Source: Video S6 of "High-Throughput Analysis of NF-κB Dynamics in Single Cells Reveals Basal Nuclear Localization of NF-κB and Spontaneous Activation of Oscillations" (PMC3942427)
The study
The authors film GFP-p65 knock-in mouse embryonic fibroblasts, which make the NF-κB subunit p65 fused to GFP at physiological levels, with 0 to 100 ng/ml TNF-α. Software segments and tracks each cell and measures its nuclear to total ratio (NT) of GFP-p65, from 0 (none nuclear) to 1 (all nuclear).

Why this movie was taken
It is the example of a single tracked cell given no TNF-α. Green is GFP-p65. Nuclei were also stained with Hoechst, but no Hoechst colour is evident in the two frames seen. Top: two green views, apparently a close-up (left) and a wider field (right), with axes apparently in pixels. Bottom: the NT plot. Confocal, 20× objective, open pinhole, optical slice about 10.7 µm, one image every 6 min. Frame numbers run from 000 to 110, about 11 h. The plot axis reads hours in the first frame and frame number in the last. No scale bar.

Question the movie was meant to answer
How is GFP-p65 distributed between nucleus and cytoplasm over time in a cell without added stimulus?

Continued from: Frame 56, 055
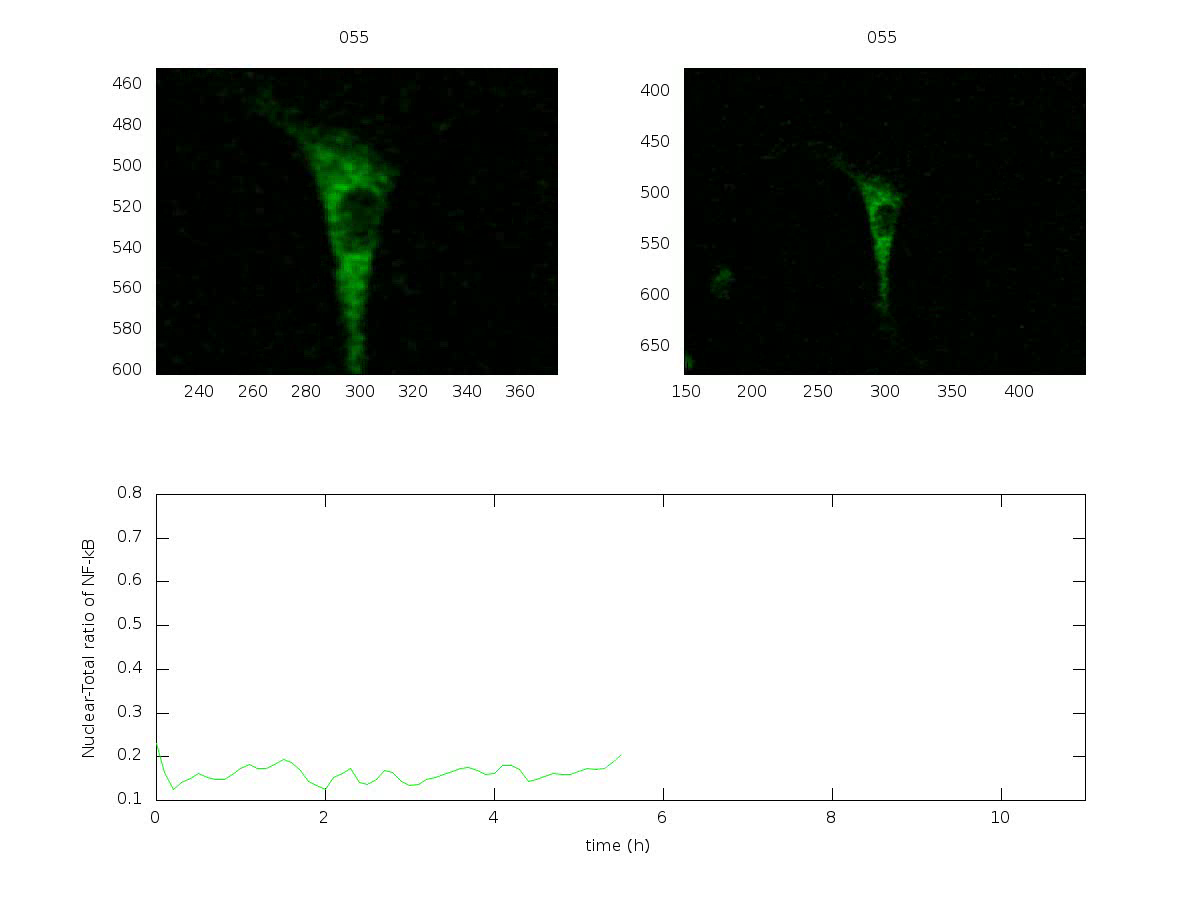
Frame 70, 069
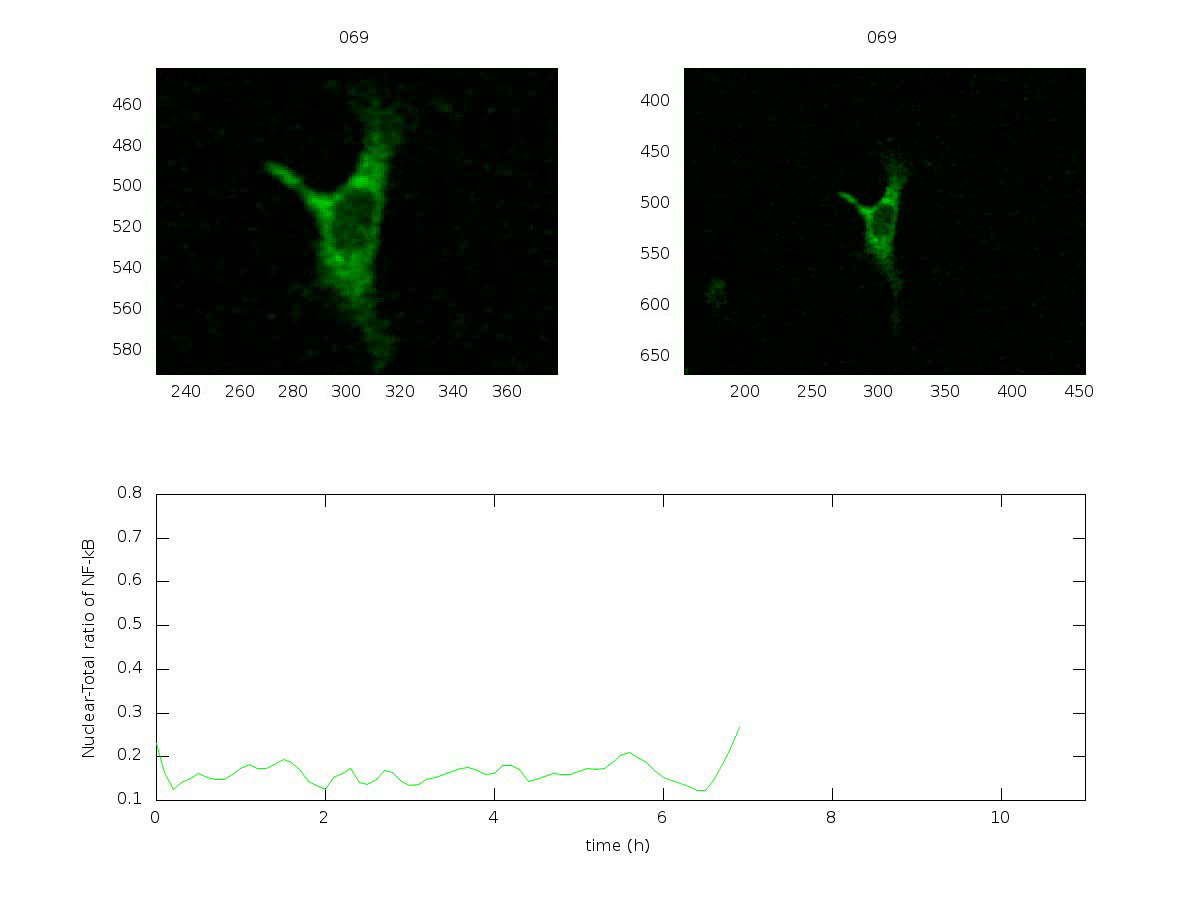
The fibroblast splits its leading end into two competing arms, then abandons the original one, while NT begins its clearest rise so far. The leading arm first lengthens, and by clock 062 a second arm sprouts beside it. By 064 a taut concave margin joins them, and by 067 the original arm has thinned to a long strand. By 069 that arm has recoiled into a short, bright stub while the newer arm has extended. Adhesion failure under actomyosin tension probably decided the contest. The nucleus makes little net progress against the neighbour.

NT peaks near 0.21 at 5.6 h and falls to about 0.12 by 6.5 h, so the previous rise was transient. It then climbs to about 0.27 by 6.9 h, the highest yet. The rise begins before the recoil is complete, and by 069 the nucleus is less dark. Modest spontaneous p65 entry is now plausible, but the contracting body also brightens, so overlapping cytoplasm or loss of the thin strand from the total could contribute. Most p65 remains cytoplasmic.

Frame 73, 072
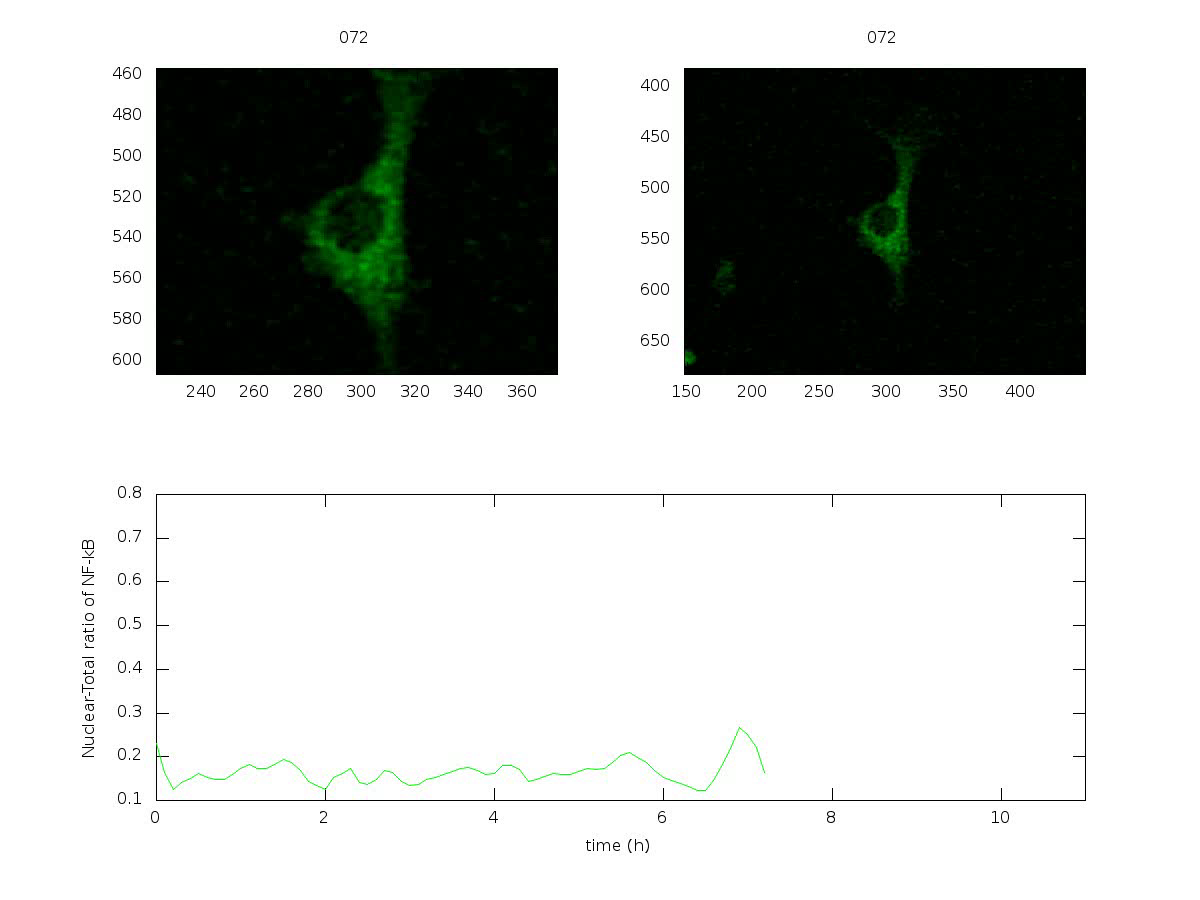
The fibroblast returns to strong cytoplasmic retention of p65, so the rise at clock 069 was brief and small. NT falls from about 0.27 to 0.16 in 18 minutes, and the nucleus clears to a dark disc with a bright rim. Modest p65 entry followed by IκB-assisted export could produce this, but so could thick cytoplasm over the nucleus thinning out. Cytoplasm compacts most brightly beside the nucleus at 070, when NT has already begun to fall, so brightness alone does not track the ratio. Either way, no full or sustained activation follows.

The abandoned arm is absorbed within 6 minutes. The nucleus springs back toward the tail by more than half its length against the neighbour, rounds up and bulges from the side of the spindle. This suggests the arm had been pulling it forward. The surviving arm then spreads a faint fan at its tip, probably a new actin-driven leading margin, while the body dims as it flattens.

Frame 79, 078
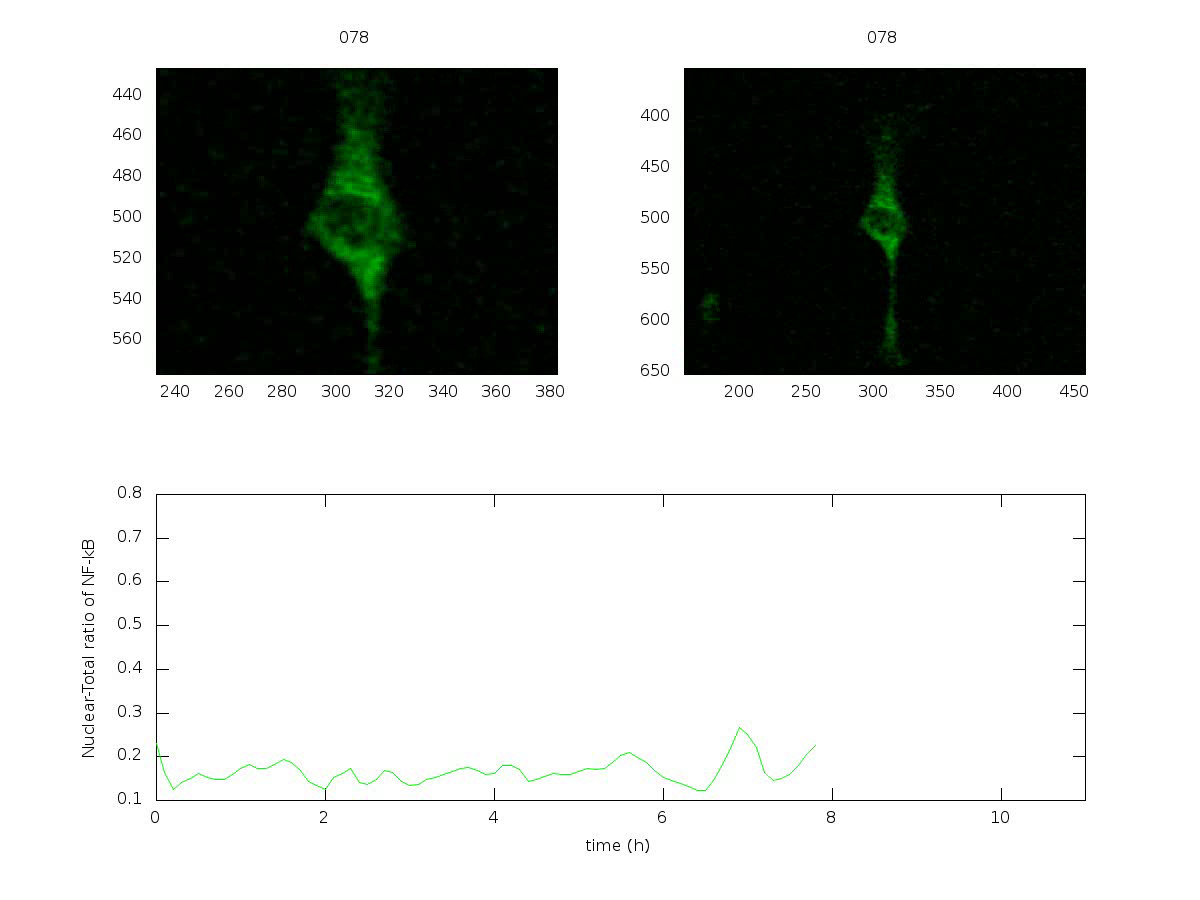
The fibroblast hauls its nucleus forward again, while NT starts a second modest rise. Against the neighbour, the nucleus advances about its own length in 36 minutes, more than recovering its earlier spring-back, and moves from its side bulge toward the cell's axis. The leading arm broadens at its base, so the surviving front is probably now bearing the traction. Behind the nucleus, the tail first fills into a thick band with a flared tip, then between clocks 076 and 078 drains to a thin strand, its tip still extended and probably anchored.

NT bottoms near 0.145 at 7.3 h and climbs to about 0.225 by 7.8 h. The climb begins while the tail is still thick, so tail thinning cannot explain its start, although it could exaggerate the later part. From 077 the nucleus is less sharply dark, consistent with slight p65 entry or more overlapping cytoplasm. Most p65 remains cytoplasmic, and two modest rises do not establish oscillation.

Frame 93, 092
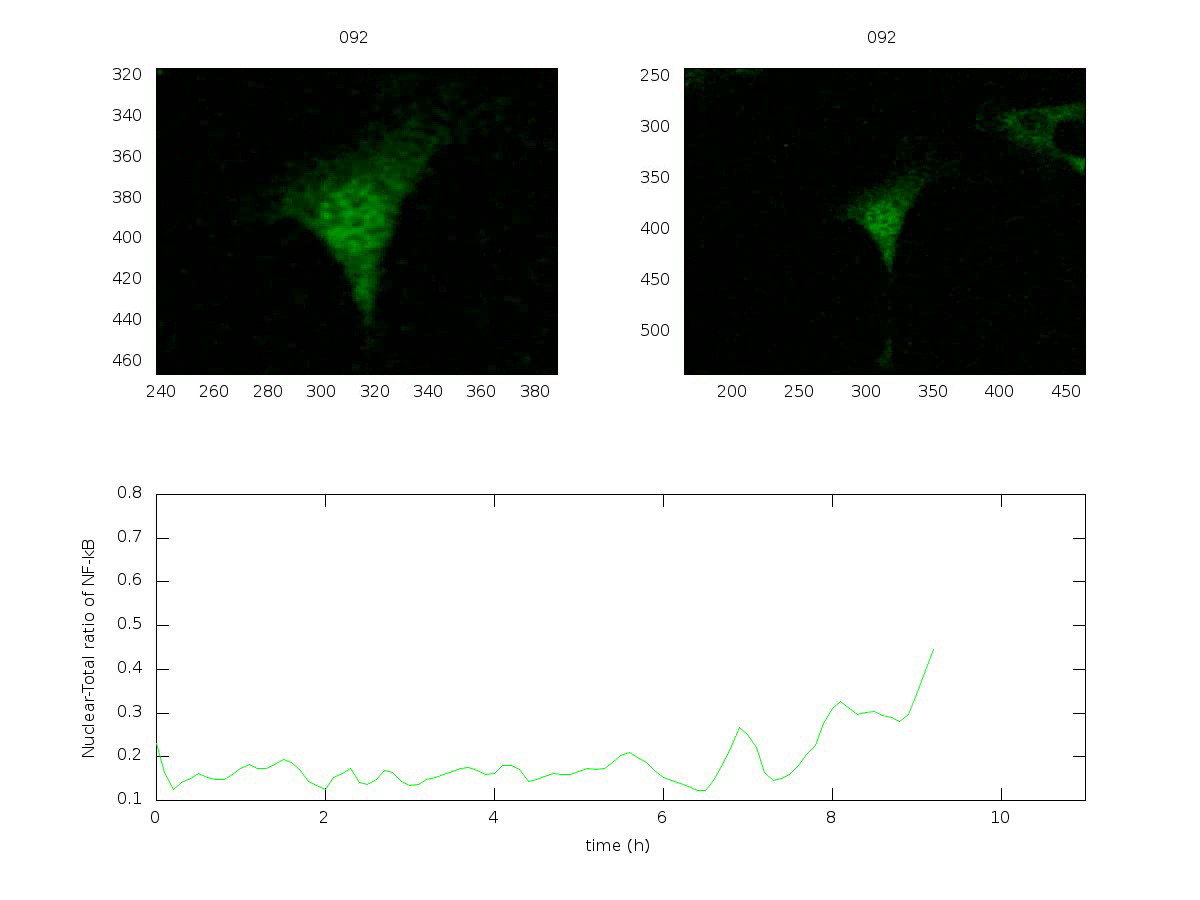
The fibroblast now loses its strict cytoplasmic retention of p65, without added TNF-α. NT climbs to about 0.325 at 8.1 h, holds near 0.28 to 0.30 until about 8.9 h instead of falling back, then rises to about 0.445 by 9.2 h. The nuclear region changes from darker than its surroundings at clock 078 to about equal from 080 to 089. By 091 and 092 it is a rounded domain roughly 1.4 to 1.6 times brighter than the nearby cytoplasm, with darker spots that are probably nucleoli, as expected once p65 has entered the nucleus. The plateau persists as the body spreads and dims, so thickness alone is a weak explanation, though faint margins missing from the total keep the size of the rise uncertain. Basal IKK activity loosening IκB control is one possible cause, as are secreted factors. Imaging stress is less likely, because published controls found that UV and 488 nm imaging did not activate NF-κB in untreated GFP-p65 fibroblasts (PMC4798970). An earlier study saw no translocation in untreated cells of this kind (PMC2747007), so this behaviour is probably uncommon.

The cell meanwhile migrates forward by about four nuclear lengths. Its tail recoils by 080, probably releasing the body to advance; a forked rear then narrows to a new thin strand, while the front spreads into a broad, asymmetric fan.

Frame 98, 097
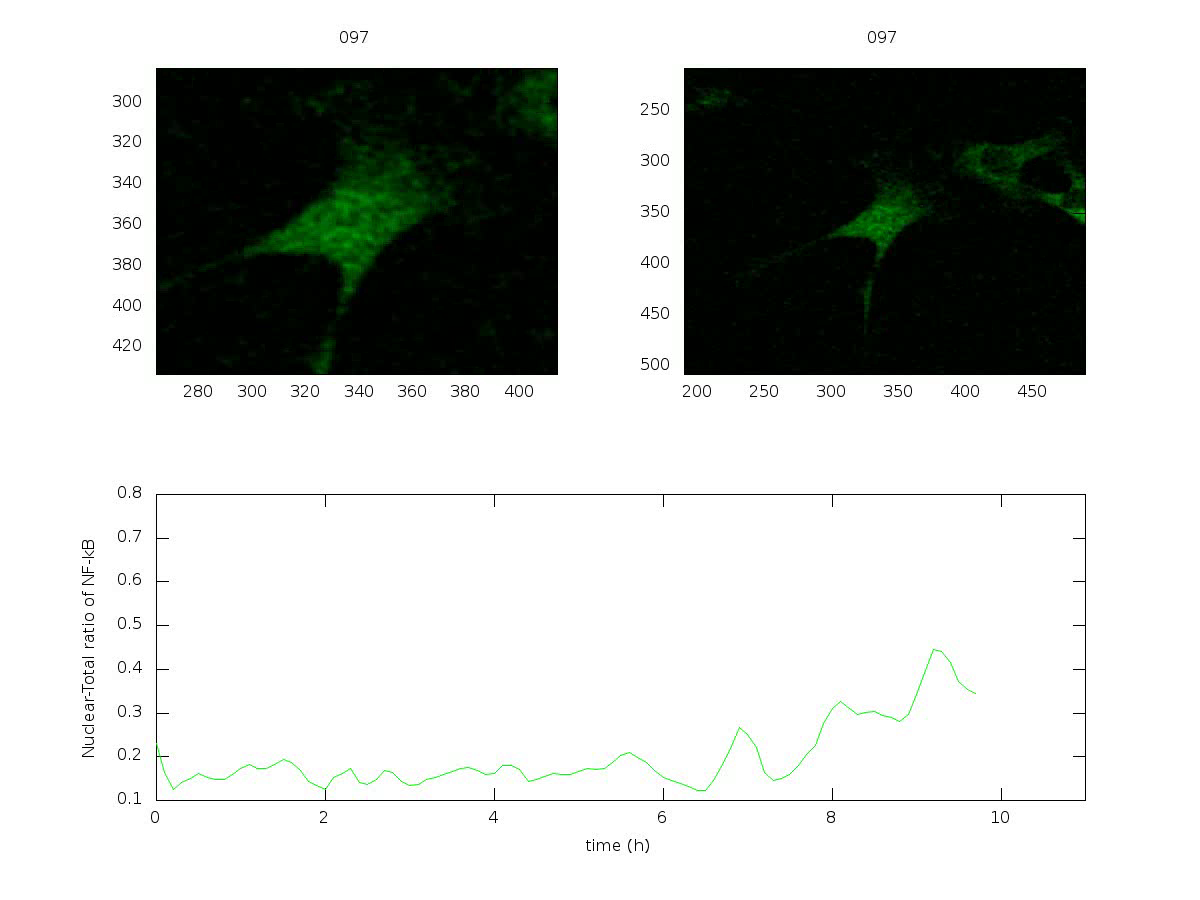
The fibroblast has let p65 into its nucleus and is now partly clearing it again, still without added TNF-α. At clock 093 the rounded nuclear domain is about 1.7 times brighter than the surrounding cytoplasm, sharply bounded, and still contains darker, probably nucleolar spots. Earlier compaction left the nucleus dark with a bright rim, so this reversed contrast is the best evidence yet for real p65 entry. The entry is also large: NT peaks near 0.445 at 9.2 to 9.3 h, which matches the first peak (about 0.445) of the paper's example non-oscillating cell given 1 ng/ml TNF-α and approaches the 0.54 of its example oscillating cell given 10 ng/ml. NT then falls to about 0.345 by 9.7 h, still well above its early range, as the nucleus blends into the cytoplasm from 095. Newly made IκBα exporting p65 would fit this partial fall, though flattening of the body could contribute.

The nucleus meanwhile advances about one and a half times its own length. A side point extends into a long, tapering arm, with a taut concave edge between it and the tail. The tail stretches into a thin strand whose far end appears to shorten by 097, probably as rear adhesions release.

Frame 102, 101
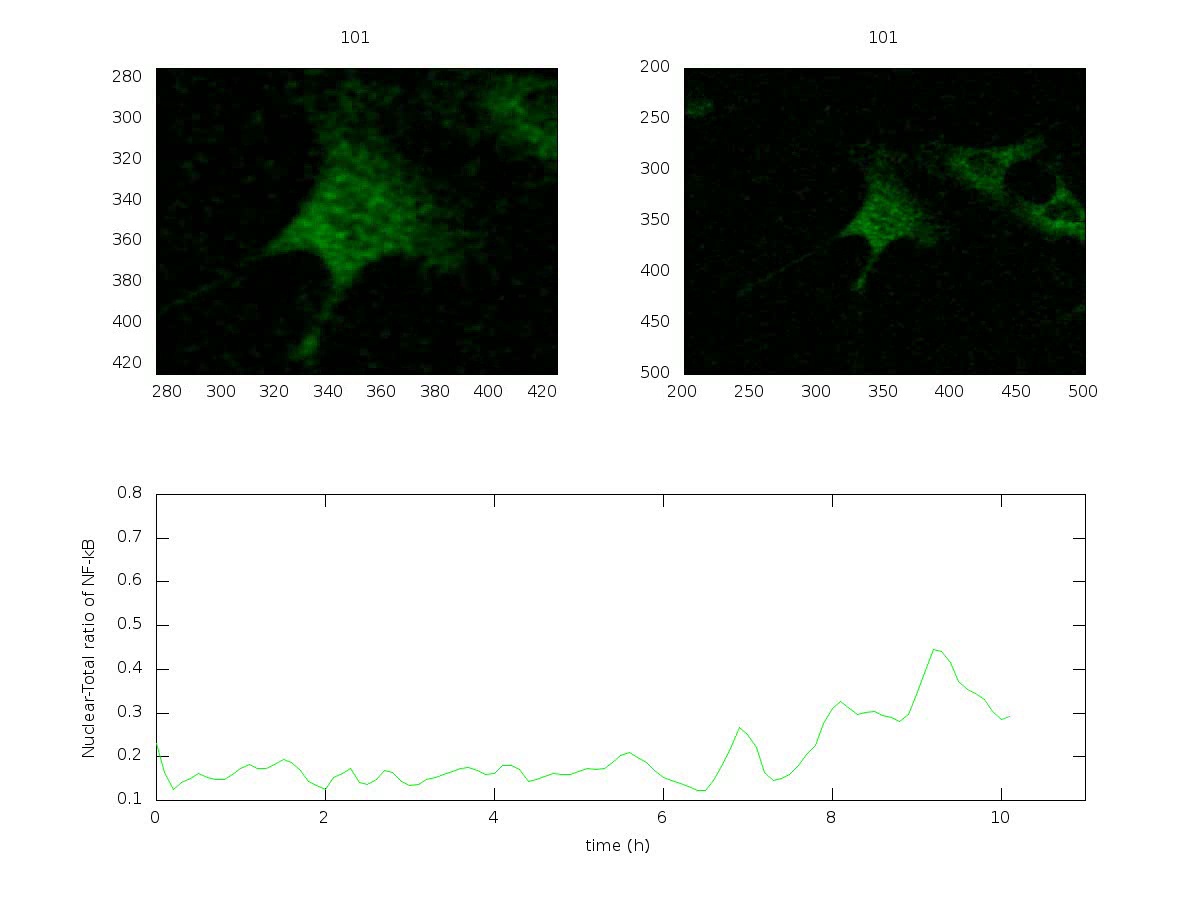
The fibroblast continues to lose nuclear p65 but has not restored its early cytoplasmic retention. NT falls from about 0.345 to 0.285 by 10.0 h, then levels off near 0.29, still well above the 0.12 to 0.20 typical of the first hours. The body becomes nearly uniform in GFP-p65, with at most a faint darker patch at clock 100 and no clear dark nucleus with a bright rim. This is consistent with slower, IκB-assisted p65 export that leaves import and export closer to balance. The body also spreads and probably flattens, however, so changing overlap with cytoplasm may contribute, and one nearly flat step does not establish a plateau.

The tail recoils by about two nuclear lengths, carrying a swollen tip, as expected when a rear adhesion releases and cytoplasm collects at the retracting end. The side arm drains into a thin strand while its far end stays put, so it now acts as a second, still-anchored tail. Meanwhile the front widens into faint, divergent corners, probably driven by actin growth.

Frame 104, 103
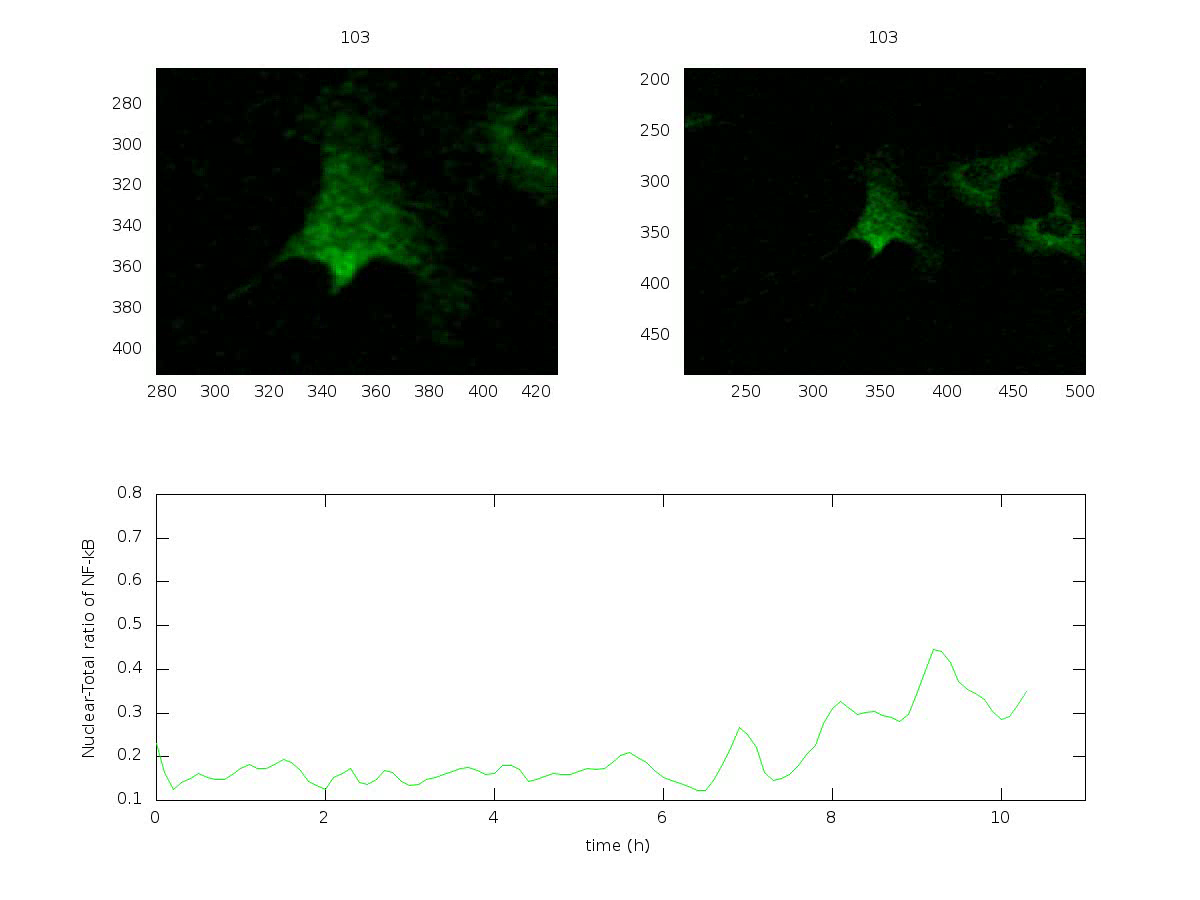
The fibroblast begins another modest rise in NT, while both neighbours keep p65 out of their nuclei. NT climbs from about 0.29 to 0.35 in 12 minutes. The rise starts while the tail is still extended, so its later recoil cannot explain the start, although it could add to the second step. Renewed p65 import is plausible, but no distinct nucleus is visible to confirm it. The neighbours' dark ovals, ringed by GFP-p65, show that nuclear exclusion is detectable here. This argues for a cell-specific loss of retention rather than a uniform response to secreted factors or imaging stress, though cells can differ in sensitivity.

The recoil at 101 was only partial: at 102 the tail is a straight strand reaching slightly farther, then by 103 it snaps into a short stub. The brightest patch is this compacted cytoplasm, probably not the nucleus. The body narrows, the side strand fades, and a faint lobe spreads on the opposite flank, probably a new actin-driven protrusion.

